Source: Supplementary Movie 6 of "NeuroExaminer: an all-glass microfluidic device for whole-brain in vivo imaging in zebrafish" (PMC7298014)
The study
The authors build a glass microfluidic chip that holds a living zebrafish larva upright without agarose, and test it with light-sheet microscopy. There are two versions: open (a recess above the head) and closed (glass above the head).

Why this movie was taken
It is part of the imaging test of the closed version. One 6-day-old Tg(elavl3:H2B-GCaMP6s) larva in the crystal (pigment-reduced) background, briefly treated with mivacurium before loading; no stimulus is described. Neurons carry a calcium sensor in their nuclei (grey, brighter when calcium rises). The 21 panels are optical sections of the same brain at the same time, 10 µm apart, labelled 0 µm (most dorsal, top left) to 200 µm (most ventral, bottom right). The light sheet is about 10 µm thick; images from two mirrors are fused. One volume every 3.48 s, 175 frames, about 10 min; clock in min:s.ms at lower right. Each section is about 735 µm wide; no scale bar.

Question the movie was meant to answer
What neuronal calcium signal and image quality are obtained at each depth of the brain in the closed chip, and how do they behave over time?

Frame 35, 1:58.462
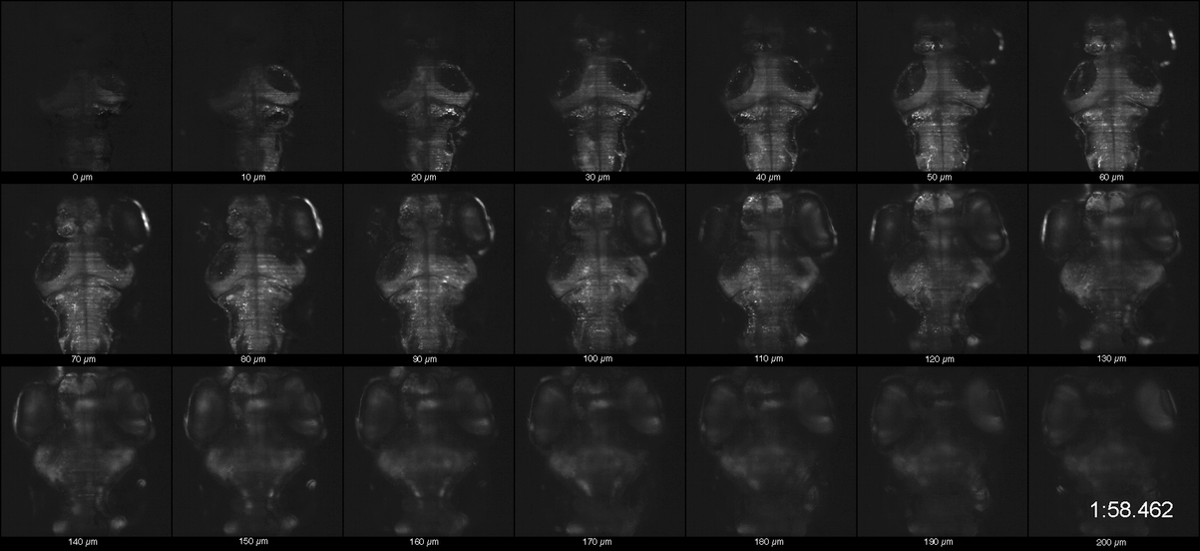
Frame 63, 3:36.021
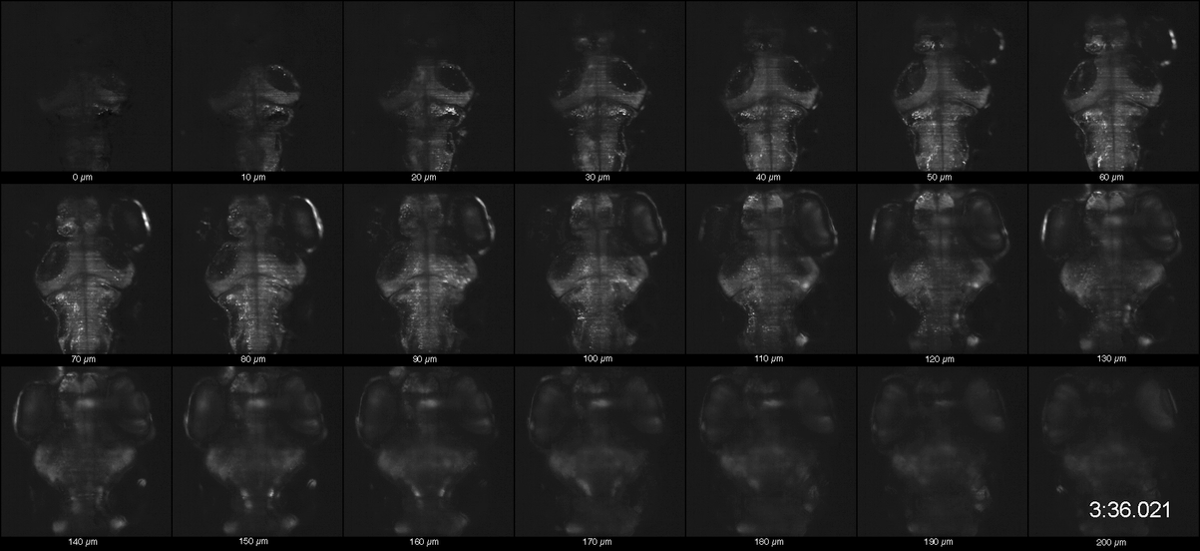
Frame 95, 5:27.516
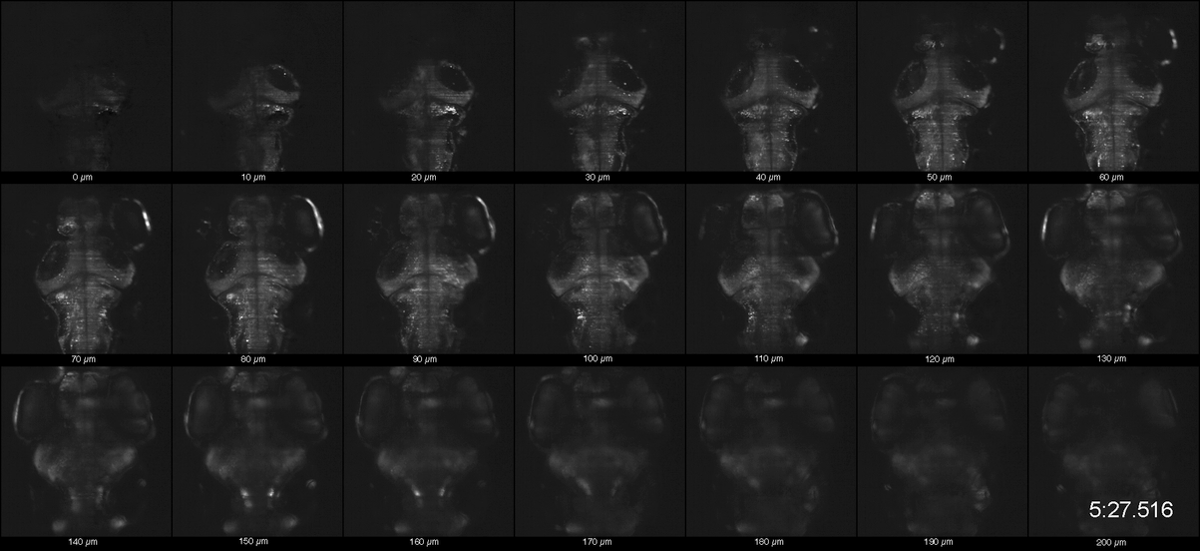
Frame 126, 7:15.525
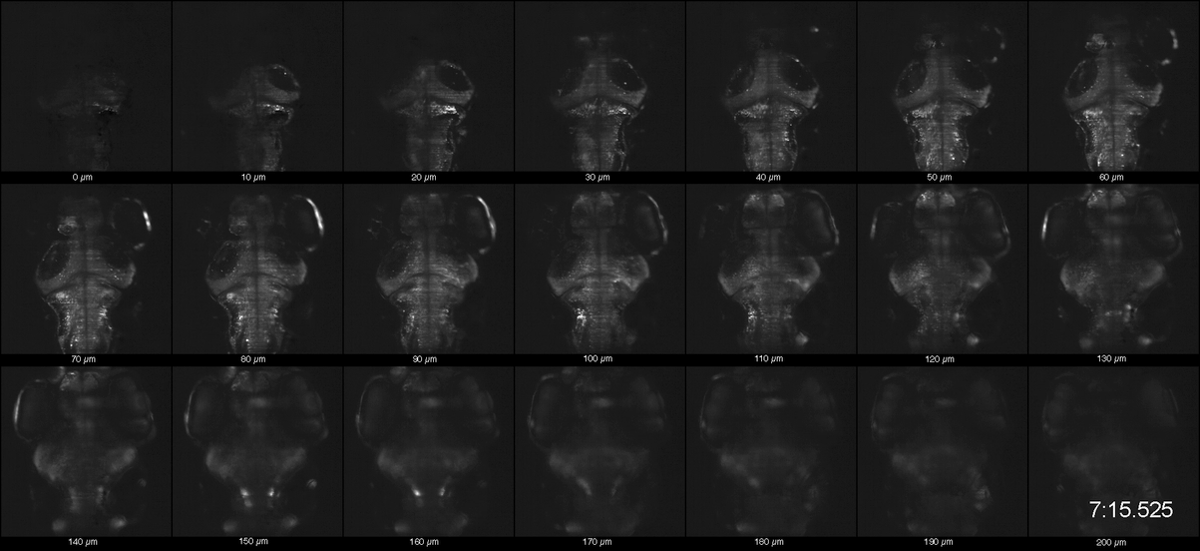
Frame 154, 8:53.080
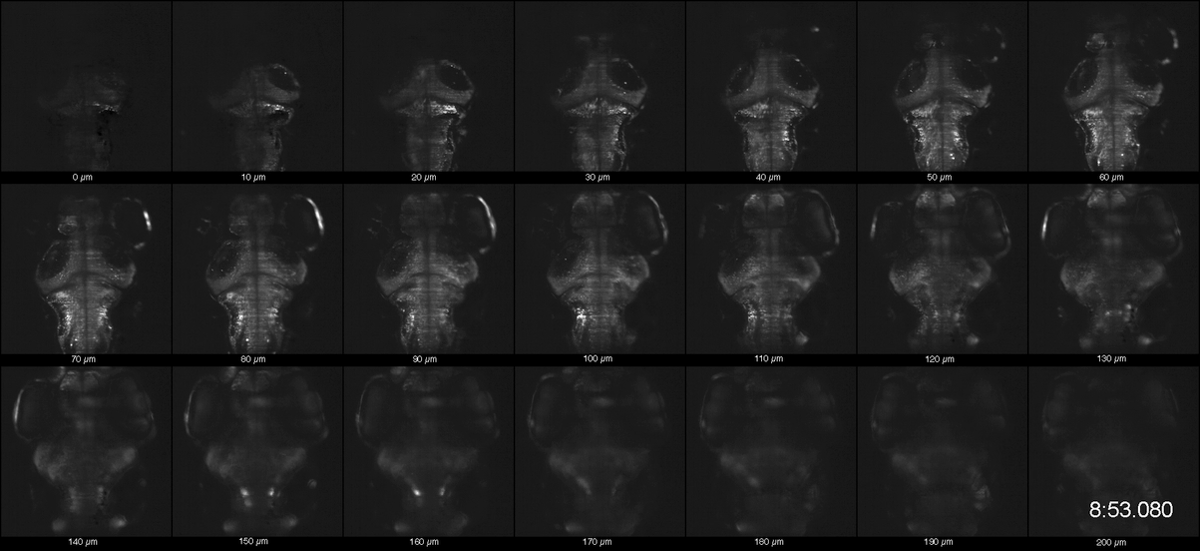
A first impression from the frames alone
A bilateral deep hindbrain pair loads with calcium first, one side about a minute before the other. The spot on the higher-lying side climbs from about 1:13 and its partner from about 2:09, to roughly 2.5 times their early signal, without following the bouts. They stay compact at a depth where most tissue is a blur, so they are probably a dense or very bright cell group. They rise minutes before the other slow increases. The ventral, paired, caudal position makes inferior olive, ventral reticular or visceral/respiratory motor neurons possible; this is inference. The staggered start argues against one common optical cause.

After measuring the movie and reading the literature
Paired deep hindbrain spots brighten, one side first
In one larva held in a closed glass chip after a muscle relaxant, two small matching spots deep in the hindbrain slowly become two to three times brighter, the right about 50 to 120 seconds before the left; the right spot is among the first places in the hindbrain to brighten, the left is not.

In one larva in the closed chip, 2 of 2 matching spots in the ventrolateral hindbrain brighten slowly at 150-160 µm. They lie about 112 µm apart and are 17-21 µm wide. After drift correction they stay in place and rise 1.9- to 3.1-fold above offset. The right reaches half its rise at 146-160 s, the left at 230-254 s; the lag is 52-118 s, depending on plane and threshold.

The claim that the pair comes first must be narrowed. Of 58 sustained compact risers in the hindbrain window, none reaches a fixed gain before the right spot, but 4 have an earlier half-rise. Six precede the left spot by the fixed gain and 20 by half-rise. So the right is an early focus; the left brightens alongside other sites, several at the same rostrocaudal level.

A global optical cause is unlikely. Tissue between the spots on the same rows is steady, neighbouring tissue on the right changes by 0-6%, and signal summed through depth rises three- to fivefold. But the stagger alone does not exclude optics: two sheets light the two sides and are fused, dark holes appear at the right, and right-side muscle or fin gains 29%. Without a calcium-insensitive marker, a nuclear calcium rise is the best reading, not proof.

The spots follow the ten bouts only weakly; bouts end by about 250 s. Broad lateral hindbrain brightens mostly later, with half-times of 400-500 s.

The open-chip fish has a similar pair at 170-190 µm, bright from the start, which dims. So it repeats in 0 of 1 independent movie that can test it. One fish per chip cannot show that the chip causes the rise.

The source paper does not report it in the parts read. Its traces come from 70 µm over 101 s, its sections skip this depth, and its projection carries unmarked patches there. The authors excluded unhealthy larvae with irregular high calcium, which weakens a dying-fish reading. The nearest printed result is the hindbrain-first calcium wave after cardiac arrest in zebrafish; it is later and spreads to the forebrain. A review reports brainstem neurons resisting anoxia better in mammals. Stress, recovery from mivacurium and a state change all remain open. The cell group is unidentified; a marginal nucleus or ganglion fits at least as well as inferior olive. What is left as new is one focal, staggered pair in one fish: modest interest.

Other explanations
1. Drift or focus (10%). For: y drift, 2-3 px tectal edge movement, z shift up to about 1 plane rostrally and deep; L170 falls late while L140 rises. Against: spots fixed after registration; z-summed signal still rises.
2. Light path or fusion artefact (15%). For: dark holes beside the right caudal hindbrain late, non-linear fusion of two mirror views, right muscle/fin 1.29x. Stagger does NOT exclude this, because the sides are lit separately. Against: neighbours at 1.0-1.06x cannot share a 3x gain.
3. Recovery from the brief mivacurium, or tonic activity / state change (about 35% as cause). Not excluded; no test available.
4. Tilt: the right side is higher, so equal plane labels compare different levels; it cannot delay a trace in one fixed cell group, but the lag does vary with plane (52-118 s).
5. Identity: the spots end an oblique strip on the ventrolateral brain margin in both fish. A marginal nucleus or cranial ganglion is as possible as a central nucleus. Inferior olive is doubtful (about 56 µm from the midline) but was not tested by registration.

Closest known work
Nearest: PMC5583756 (opened, passages). After mechanical cardiac arrest in HuC:GCaMP5 zebrafish, a calcium wave starts in hindbrain and spreads to midbrain and telencephalon, with calcium overload (15 of 26 fish; latency 1801 s). Same: hindbrain first, sustained load. Differs: induced arrest, far later, wave to forebrain. Left as new: one focal bilateral deep pair with a measured side-to-side lag, in one fish with no known arrest; passages read do not mention these.
PMC10883660 (opened, passages): larval inferior olive, a candidate identity only.
PMC10227869 (opened, passages): review of the dying brain; brainstem more resistant to anoxia in vitro, which speaks against a hindbrain-first weak point.
PMC8884062: search hit only, not opened.

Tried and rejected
Registration, z-offset matching, row profiles, ring subtraction, z-summed and brightest-pixel traces, saturation check and control structures: none removed the rise. Ranking of 58 risers rejected "both spots first". Tectal-edge risers coincide with 2-3 px edge movement and were not used as early calcium. The ranking covers only the hindbrain window (x 45-125, y 100-158), with local-contrast amplitude above 15. In the open fish, six fixed regions end lower than they start (two at 170 µm dip and partly recover), and the brightest-pixel trace falls from 147 to 118 and 144 to 110; z drift there is evident but was not measured. Seven literature searches in all found no report of this pair.

